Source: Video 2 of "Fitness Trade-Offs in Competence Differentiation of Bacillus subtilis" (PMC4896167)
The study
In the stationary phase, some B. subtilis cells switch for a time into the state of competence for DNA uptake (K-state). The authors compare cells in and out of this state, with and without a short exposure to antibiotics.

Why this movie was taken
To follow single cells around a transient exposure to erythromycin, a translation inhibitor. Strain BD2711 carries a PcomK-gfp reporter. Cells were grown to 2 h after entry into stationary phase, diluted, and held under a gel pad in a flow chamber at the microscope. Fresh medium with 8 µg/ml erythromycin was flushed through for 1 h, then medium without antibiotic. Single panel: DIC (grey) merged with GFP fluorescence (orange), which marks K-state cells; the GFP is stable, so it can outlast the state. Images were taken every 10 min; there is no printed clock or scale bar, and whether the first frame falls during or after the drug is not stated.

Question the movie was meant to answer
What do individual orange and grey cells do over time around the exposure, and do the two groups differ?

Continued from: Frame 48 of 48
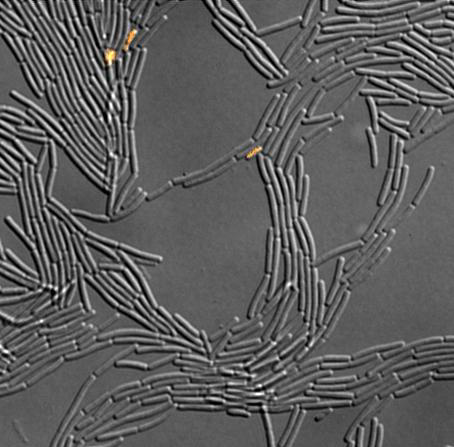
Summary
Noise and positive feedback on ComK split this clonal population into six K-state cells marked by stable PcomK-gfp and roughly nine unmarked cells. Both types stayed arrested for about 160 minutes, consistent with erythromycin-blocked ribosomes, stationary-phase lag or, in K-state cells, competence itself. A mid-field GFP-negative rod abruptly lost density at 60–80 minutes, and one K-state cell lost its GFP over 80–110 minutes, probably through membrane leakage. A K-state cell restarted first (160–190 minutes). The upper-middle and lower-edge K-state cells, then the long GFP-negative rod, followed by about 210 minutes, and the left K-state cell soon after. The upper-middle cell brightened about fourfold in total signal by 280 minutes while elongating, so translation and PcomK-driven expression ran together. Elongation reached about 30% per 10 minutes and then diluted GFP until growing K-state descendants looked unmarked, while arrested cells kept their signal. Septa appeared in a burst in the first filament (280–300 minutes). Joints began to part by 330–340 minutes and widely from about 390, probably through autolysins and growth pressure; elongation slowed from about 430 minutes, perhaps from nutrient or oxygen depletion.

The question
The movie answers partly. Four of six K-state cells regrew, one leaked and one stayed arrested; among about nine GFP-negative cells, two clearly regrew, several became ghost-like and the rest stayed arrested (frames 1, 20, 31). K-state cells were first or level in restarting (frames 17–22), and growth rates overlapped afterwards. Without drug, competent cells normally lag non-competent ones by more than 90 minutes (PMC4474612), so the usual order is absent here. The groups therefore seem to differ in the fraction recovering, not consistently in speed. At least one GFP-negative cell was already faint at the start, numbers are too small for a firm difference, drug timing is unknown and there is no untreated control, so erythromycin tolerance is not demonstrated.

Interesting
1. The upper-middle K-state cell made new GFP while it elongated (frames 20–29), and the lower-edge cell did so briefly; the left and touching-pair cells did not. Recovery of translation, rather than ComK clearance, may have released growth, or translation of stored gfp mRNA may explain the rise. The brightening is well supported, though the display saturates. A short-lived ComK reporter with a constitutive second reporter could separate these.

2. One compartment of that lineage stayed arrested and GFP-bright while its flanks grew, even after it broke free (frames 35–48). Siblings may differ in ComK level, damage or dormancy. The split fate is well supported; its cause is unknown. A membrane-potential dye with the short-lived ComK reporter could test it.

3. Chains broke into shorter rods as growth slowed (frames 40–48), as if septation and autolysis outlasted elongation. Some joints had parted during fast growth (frames 34–38), so slowing cannot be the only trigger; ready joints may simply snap under load. Constant-flow microfluidics, a σD-dependent reporter and lytF mutants could separate these explanations.

